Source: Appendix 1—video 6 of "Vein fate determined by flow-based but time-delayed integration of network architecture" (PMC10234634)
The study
The authors image vein networks of the slime mold P. polycephalum, either whole or close up, measure vein radius and internal flow over time, and ask how shear rate and network layout relate to what happens to individual veins.

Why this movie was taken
It is one of the close-up recordings and includes the vein the authors call #L, which is not labelled in the frames. The network grew from microplasmodia between two agar layers; no treatment is described. Single bright-field view with no fluorescent marker: veins look grey on a pale background, and particles naturally present in the cytoplasm are used to measure flow. Caption timing: repeating sets of 5 frames at 600 ms and 1 frame at 2.5 s; the long exposure appears as a bright or white flash, an imaging effect. The printed clock runs from 0:00:02 to 0:00:59, although sessions lasted about an hour, so how it relates to the full recording is unsure. Scale 0.513 µm per pixel (unsure if this file was resized).

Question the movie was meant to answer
Do vein radius and the flow inside the veins change over time, and if so, how are the two related?

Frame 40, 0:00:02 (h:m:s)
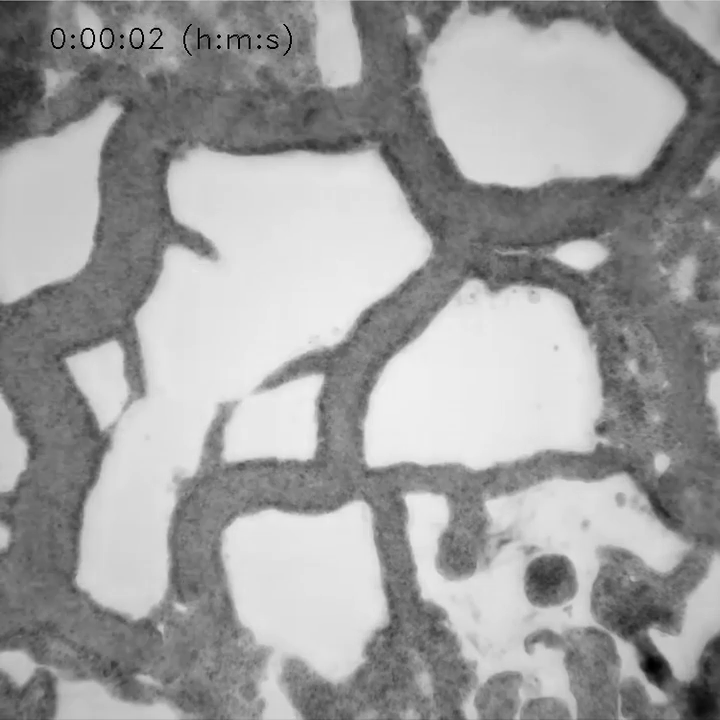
This network is a single giant cell: a *Physarum* plasmodium whose many nuclei share one cytoplasm, drawn out into connected tubes. Each vein has a gel-like ectoplasmic wall containing actomyosin around a fluid endoplasm, and here the darker rims and paler, finely granular cores of the wider veins fit that layout. In *Physarum* generally, the wall contracts rhythmically, with a period of about one to two minutes, and pushes the endoplasm back and forth, carrying nutrients and signals. Over longer times veins also widen, thin or disappear. The recording asks whether flow, which sets the shear on the wall, and vein radius change together; the drifting granules serve as natural flow tracers.

At this moment the network is well connected but uneven. Broad trunks meet at open junctions, and a mid-sized diagonal vein joins an upper trunk to the thinner veins below. From that vein a side branch tapers to a pale thread facing a stub on the vein below, probably a link that is nearly severed, though one still frame cannot exclude two tips growing together. Other blunt spurs end without partners. Toward the lower edge, lobes and a rounded, apparently separate body suggest microplasmodia that are unfused or detached. Flow direction and contraction phase cannot be read yet.

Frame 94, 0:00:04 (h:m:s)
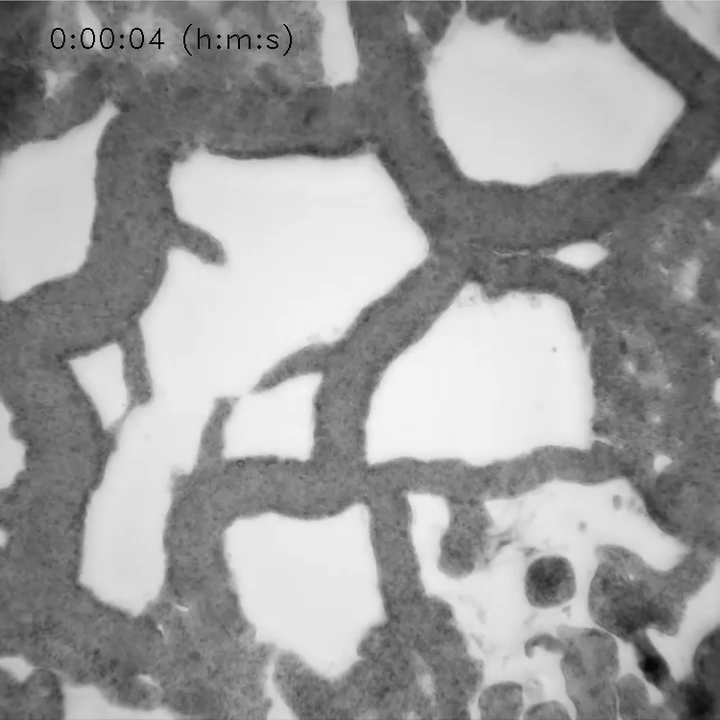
The network is filling in this view. Endoplasm is probably being squeezed in from contracting regions outside the field while the walls here relax. Veins of very different size widen together: the left trunk and the diagonal vein by about a tenth, the curved vein below and, most of all, the thin descending branch also swell, and the agar spaces between them shrink. The short spur on the left trunk also lengthens and fattens, as expected if a blind side pocket fills under pressure. The patchy sheet on the right darkens as its pale gaps partly close, consistent with a thicker layer of cytoplasm.

Such shared, quick widening fits the dilation phase of the contraction rhythm better than lasting adaptation, which should set some veins apart from others. If the clock shows playback time, the real interval could be most of a minute, enough for part of one filling phase. The tapered side branch thickens too, but its pale thread remains pinched, so filling has not reopened that link. Flow direction is still unresolved.

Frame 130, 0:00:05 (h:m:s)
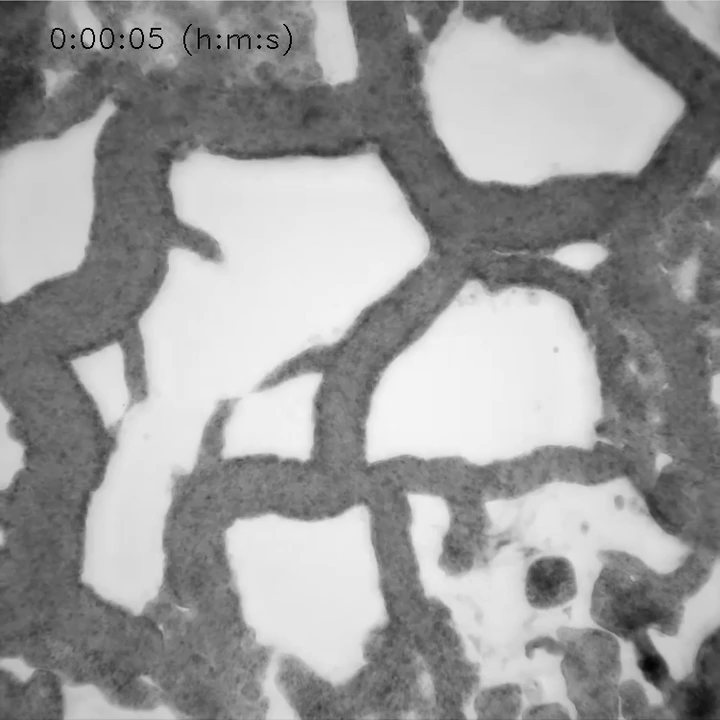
The filling has peaked in the small veins while it continues in the large left trunk, so the network does not turn from filling to emptying all at once. The blind spur on the left trunk, the thin descending branch and the hanging lobe below all slim slightly, and the diagonal vein and upper trunk begin to. The tapered side branch also thins toward its pinched thread, which remains unfilled. Meanwhile the left trunk and the curved vein below still widen a little. Wide trunks may simply fill later because they hold more endoplasm, or cytoplasm leaving the thin parts may be passing into them.

The sheet on the right thins unevenly: its inner edge draws back from the agar space, pale gaps open, and a curved vein and a broader channel stand out within it. Probably the thin cytoplasm between these routes is draining into them, as contraction or falling pressure begins to empty the region.

This reversal supports the earlier reading of rhythmic filling over growth. The clearer channels could still mark early sorting of the sheet into veins, which would need to persist over later cycles. Granule positions differ, but cannot be matched well enough to give flow direction.

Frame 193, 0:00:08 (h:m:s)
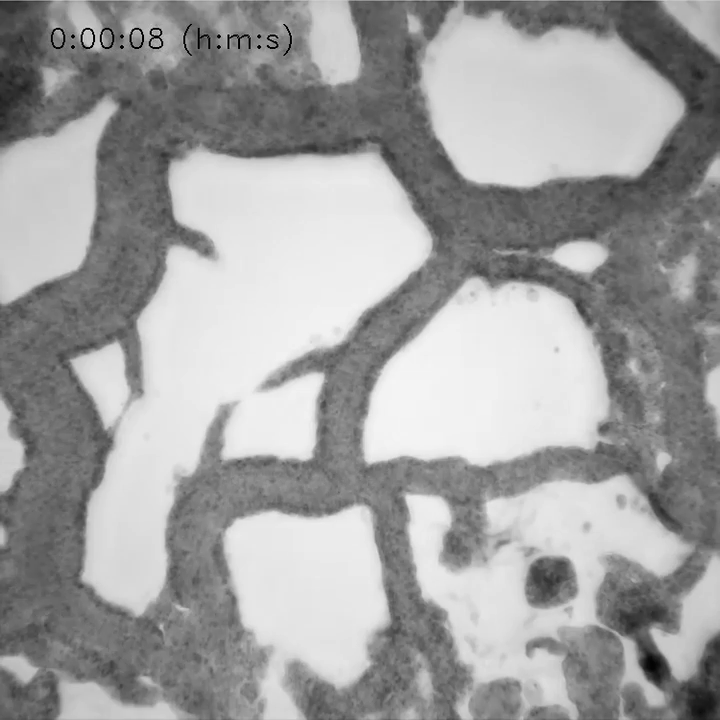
The emptying phase has now spread from the spurs and thin branches into the conducting veins. The diagonal vein, which had stayed near its swollen width, narrows gradually along its whole length by roughly a tenth, and its paler core stands out more clearly between dark rims. The curved vein, the vein descending from the lower junction and the transverse vein slim too, whereas the broad trunks change proportionally less. The left spur shortens and thins, and the right-hand sheet retreats further from the agar space.

Actomyosin contraction in the walls is probably expelling endoplasm beyond the view, although passive recoil as pressure falls would look similar. Shared narrowing again favours the contraction rhythm over loss of individual veins. If narrowing accompanied the same volume flow, wall shear would rise steeply, but granule motion still cannot be read here. The tapered side branch also slims, and its pinched thread fades almost out of view, so the link may be parting now; whether it refills remains open.

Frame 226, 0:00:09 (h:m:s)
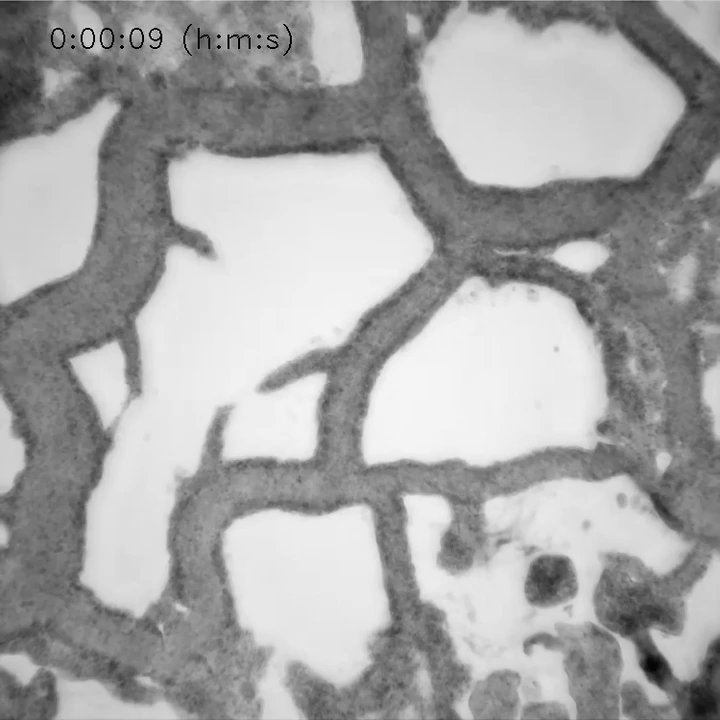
The emptying is ending at different times in different veins. The left trunk, the transverse vein and the curved vein below still narrow at least as fast as before, and their cores pale between dark rims, as expected if less endoplasm lies in the light path inside the denser wall. The diagonal vein has slowed and is near its narrowest, while the upper trunk already widens again. The lobe joined to the right-hand sheet by a short neck also changes from angular to fuller and rounder. The vein walls therefore contract slightly out of step, so endoplasm leaving one part can enter another within the view. The lobe may be receiving it under pressure from contracting veins, or drawing it in as its own wall relaxes. The nearby isolated body keeps its size, supporting the idea that it does not share this fluid circuit.

At the pinched link, the side branch now ends in a blunter tip and the pale thread is barely detectable. Cytoplasm has probably withdrawn from it, but a later filling phase must show whether the break is permanent. Flow direction remains unresolved.

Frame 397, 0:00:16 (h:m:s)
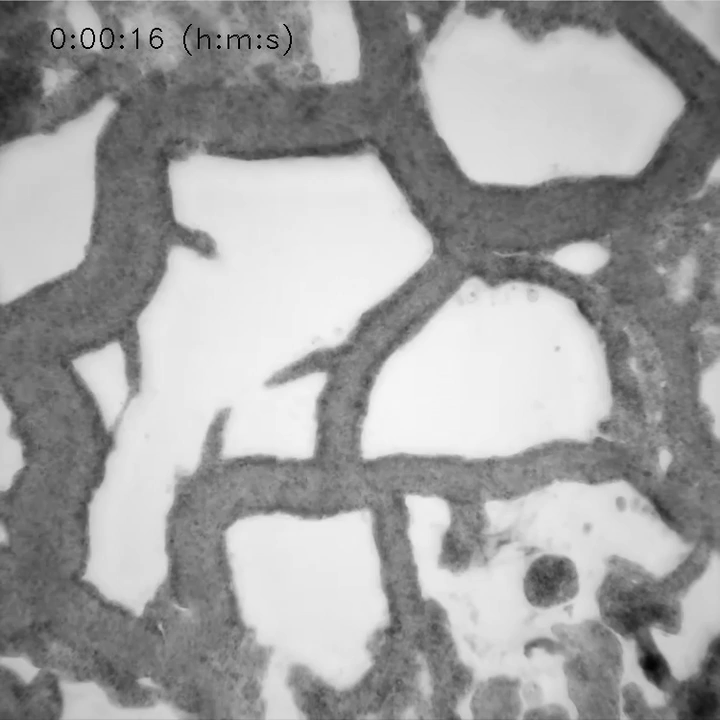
The network keeps pulsing, but the severed side branch is being lost as a connection. At 0:00:12 the diagonal vein and this branch swell together, yet the branch tip gets no farther than in the previous filling and the thread does not reopen. By 0:00:16 the branch is thinner, pointed and slightly shorter. Filling pressure has therefore failed to restore the link, which favours retraction over two tips growing together. A dead end can take in endoplasm but carries no through-flow, so low wall shear may let its wall be dismantled; this is a guess.

The network has refilled and begun to empty again within this interval. The diagonal vein is back close to its width at 0:00:09, whereas the left trunk, curved vein below and especially the transverse vein remain wider than then. Much of that mismatch could be a lag, since these veins also emptied after the diagonal vein in the previous pulse. The transverse vein, however, also swelled beyond its width at the previous filling, so it may be gaining calibre. The neck-joined lobe has become angular again, so its rounding was reversible.

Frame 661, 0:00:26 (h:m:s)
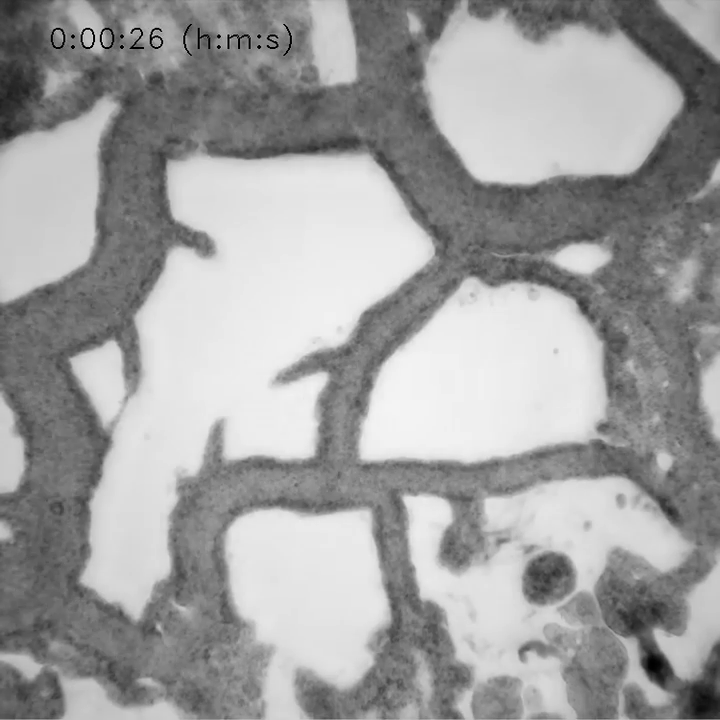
The network is still pulsing, and the broken connection shortens from both ends. The side branch tip lies farther back than at 0:00:16, and the stub facing it is shorter and thinner. The diagonal vein and its branch fill around 0:00:20, but even then the gap stays open. This supports retraction over fusion, although part of the branch's shortening follows the pulse. Both dead ends are probably returning endoplasm to their parent veins as the wall material is taken back.

The left trunk, transverse vein and curved vein are now narrower than at 0:00:16, with darker rims, so their earlier width was partly a delayed phase. The diagonal vein looks unchanged only because it is already refilling: its fullest and narrowest widths are each about a twentieth smaller than in the previous pulse, while those of the upper trunk are larger. Slow divergence between these two veins is therefore beginning under the rhythm.

On the right, the body below the neck-joined lobe pushes out a small rounded lobe from its tip at about 0:00:19, and this enlarges until it fills the space between that body, the neck-joined lobe and the isolated round body. A pale line keeps it apart from the neck-joined lobe, so its cytoplasm probably comes from the body below. Flow and shear still cannot be read, so the branch's link to low shear remains a guess.

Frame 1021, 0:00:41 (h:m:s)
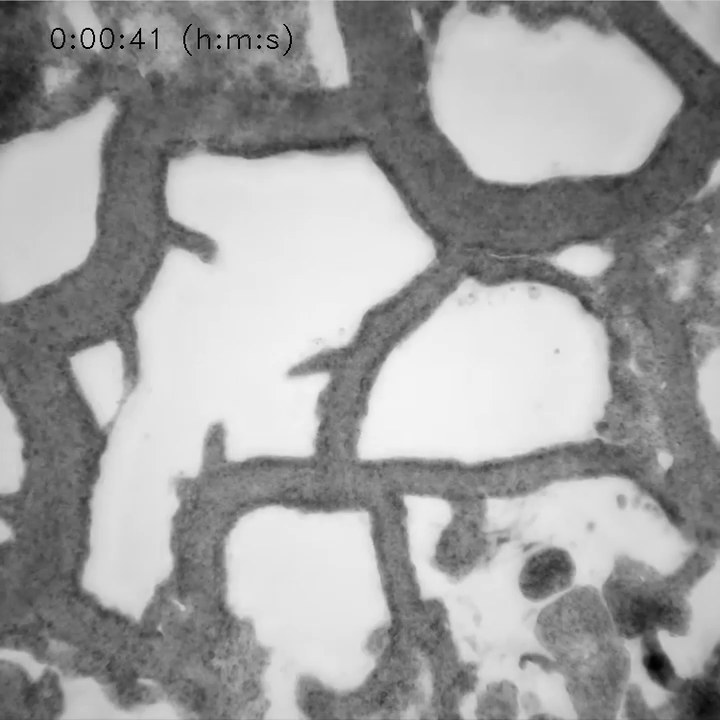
The plasmodium keeps pulsing while its veins and connections change unevenly. The broken side branch is shorter again, and its tip remains apart from the stub opposite. Because the gap stays open while the veins fill and empty, retraction remains the better reading. The stub swells and loses its point but barely shortens, so its earlier thinning was partly contraction phase.

The diagonal vein is narrowing slowly beneath the rhythm: it now empties to a width about a tenth smaller than at 0:00:09, and its fullest state has shrunk by a similar share since 0:00:04. The upper trunk moves the other way, and even when emptied is wider by more than a quarter than at 0:00:08. Comparing the same phase of successive pulses rules out a simple timing difference, so the two veins are diverging. The left trunk drifts slightly narrower.

At the lower margin, the small lobe and the body below it take on one smooth outline by about 0:00:36, as the pale crescent between them fades. Since the lobe grew out of that body, this is probably one outgrowth inflating and its fold opening, although fusion is possible. A pale boundary still separates it from the neck-joined lobe. The neighbouring round body is pushed aside and becomes oval without changing area, as expected if the lobe presses on it. Flow remains unreadable.

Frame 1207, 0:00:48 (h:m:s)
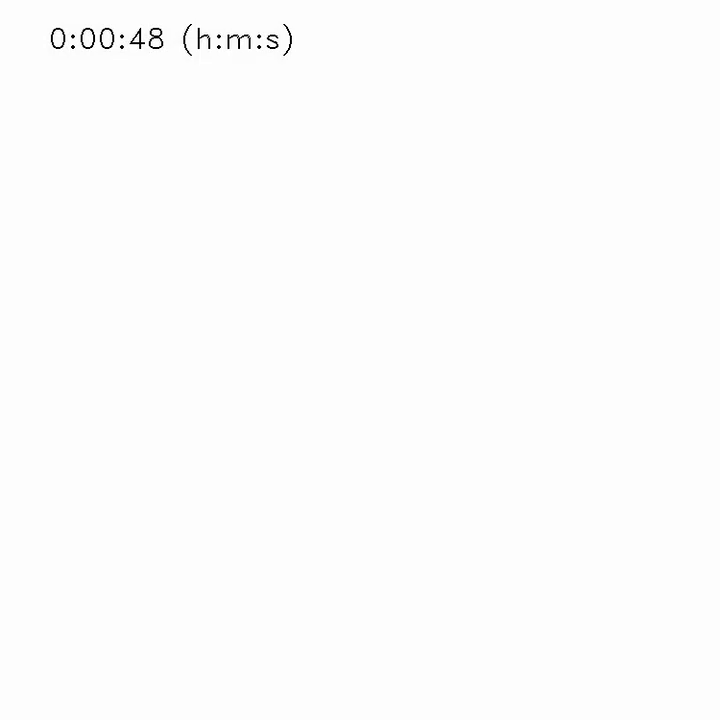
The plasmodium completes another pulse, and the broken link retracts further. The diagonal vein and its side branch fill around 0:00:43 to 0:00:44, then slim again by 0:00:48, just before the long-exposure flash, when the vein is about as narrow as at 0:00:41. Such reversible widening fits changing wall tension and endoplasmic pressure, and over this one pulse the slow loss of the diagonal vein makes little further progress.

The side branch fattens without its tip crossing the gap, and the stub opposite stays separate. Filling evidently still reaches this dead end but does not restore the connection. As the branch empties, its tip ends farther back than at 0:00:41 and the stub is slightly shorter, so the gap is wider at a similar phase. The dead end seems to advance a little with each filling and give up more than that with each emptying.

The upper trunk pulses nearly in step with the diagonal vein, swelling by about a tenth and narrowing again, so their lasting difference in width is not a phase effect. The lower lobe and the oval body remain distinct. Flow direction and shear cannot be read, so their link to radius remains untested here.

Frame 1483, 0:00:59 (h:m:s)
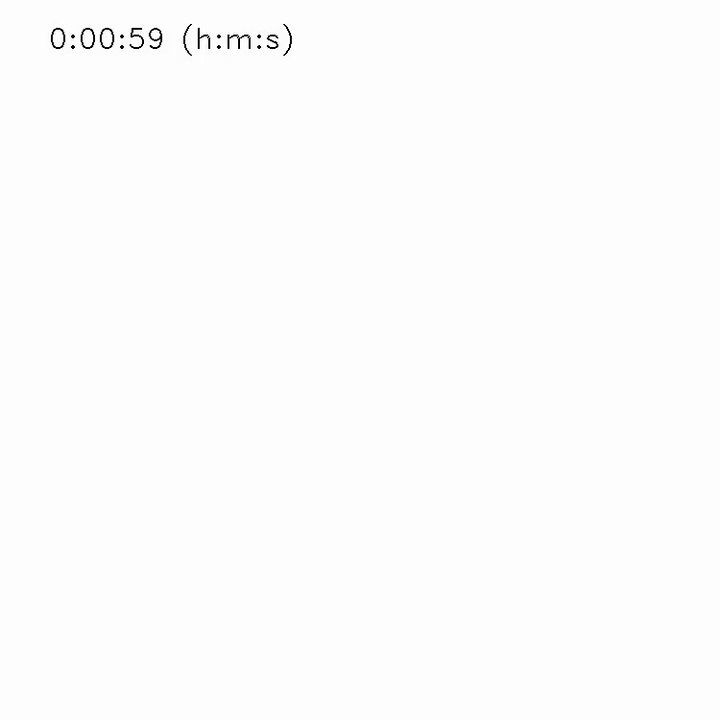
The plasmodium is still cycling its endoplasm, and slow changes in vein calibre continue beneath the rhythm. The diagonal vein is full at 0:00:51, narrows by roughly a quarter by 0:00:54, then changes little, with slight refilling by 0:00:58. Its narrowest state is the slimmest so far, about a sixth below that at 0:00:09, while its fullest state is little changed from the last pulses. The branch that once led to the broken link follows it, and the descending vein below also ends slimmer.

The veins now drift apart in a new pattern. The left trunk, curved vein and transverse vein are wider even when emptied than at 0:00:48, whereas the upper trunk, which had been broad, narrows by about a tenth. Endoplasm may be shifting from the upper route toward the left and lower ones, although a slow change in wall tension would look alike.

The side branch's tip ends slightly farther from the stub opposite, which is also shorter, so retraction continues from both sides.

By the end, the diagonal vein has pulsed repeatedly and slimmed without disappearing, while the broken link has never reopened. Radius clearly varies over time, but flow and shear were not measurable here, so these frames cannot show whether low shear led to the link's loss.

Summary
This plasmodium is one giant cell whose gel-walled, actomyosin-lined veins pump a shared endoplasm. All the veins measured swell and narrow about seven times between 0:02 and 0:59, every 8 s of clock time, and nearly in step: the diagonal vein leads, and the left and lower veins follow by roughly 1 to 1.5 s. The clock is playback time at 25 frames per second. In *Physarum* the rhythm has a typical period near 100 s (PMC8782570); the caption's timing, if it applies throughout, would make it longer here. 0:02 to 0:09 was about one cycle.

Slower changes lie beneath the pulse. The nearly severed link fades by 0:08 to 0:09 and never reopens; its side branch and facing stub then shorten step by step. The diagonal vein slims at matched phase from 0:09 to 0:55. The upper trunk widens until about 0:44, then narrows. The left trunk narrows until 0:34 to 0:41, then widens. A lower lobe buds out at 0:19 and is continuous with its body by 0:36.

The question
Partly answered: radius changes clearly, but its relation to flow is not shown. The diagonal vein fills and narrows by about a quarter in a pulse (0:51 to 0:54). Its emptied width falls by about 17%, from 0:09 to 0:55, and its full width by about 11%, from 0:04 to 0:52. Over 0:08 to 0:41 the upper trunk's emptied width rises by more than a quarter. Because like phases were compared, this is divergence and not lag. It is not one-way: both trunks reverse before 0:59, so some of it may be slow shifting of volume. Granules are visible, but their pattern in the wider veins is lost between views about a third of a clock second apart, so flow speed, direction and shear remain unmeasured. Consecutive frames in the short bursts would be needed to relate them to radius. I cannot tell which vein is #L. The recording runs on to 2:49, and the diagonal vein still pulses there, with no steady further loss.

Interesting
1. Dead ends differ in when they are lost. The broken link retracts from both sides throughout 0:09 to 0:58, while the left trunk's blind spur keeps its length; it does shorten later, after about 1:30. Lack of through-flow alone may therefore not set the pace; wall age, stiffness or the parent trunk's state could matter. The difference is clear, the cause a guess. Severing matched side branches and imaging wall actin as they retract would test it. The thin branch below the spur is also pinched to a thread from the start; that thread lasts to 0:58 but is gone by 1:45, so a pinched link can persist for many pulses.

2. The upper trunk and left trunk drift in opposite directions, first one way (to 0:41), then the other (to 0:57). Endoplasm may be rerouted between them, or their walls may soften and stiffen in turn. The drifts are clear, the cause uncertain. Cycle-averaged radii with particle tracking in both trunks would separate these.

3. The lower lobe buds from the body below it and by 0:36 shares one smooth outline, while a pale boundary still separates it from the neck-joined lobe. The isolated round body beside it is squeezed oval at constant area. This looks like inflation of one body against neighbours it does not fuse with, though a brief overlap or selective fusion is possible. Dye injected into one part would show which are joined; focal sections would reveal overlap.

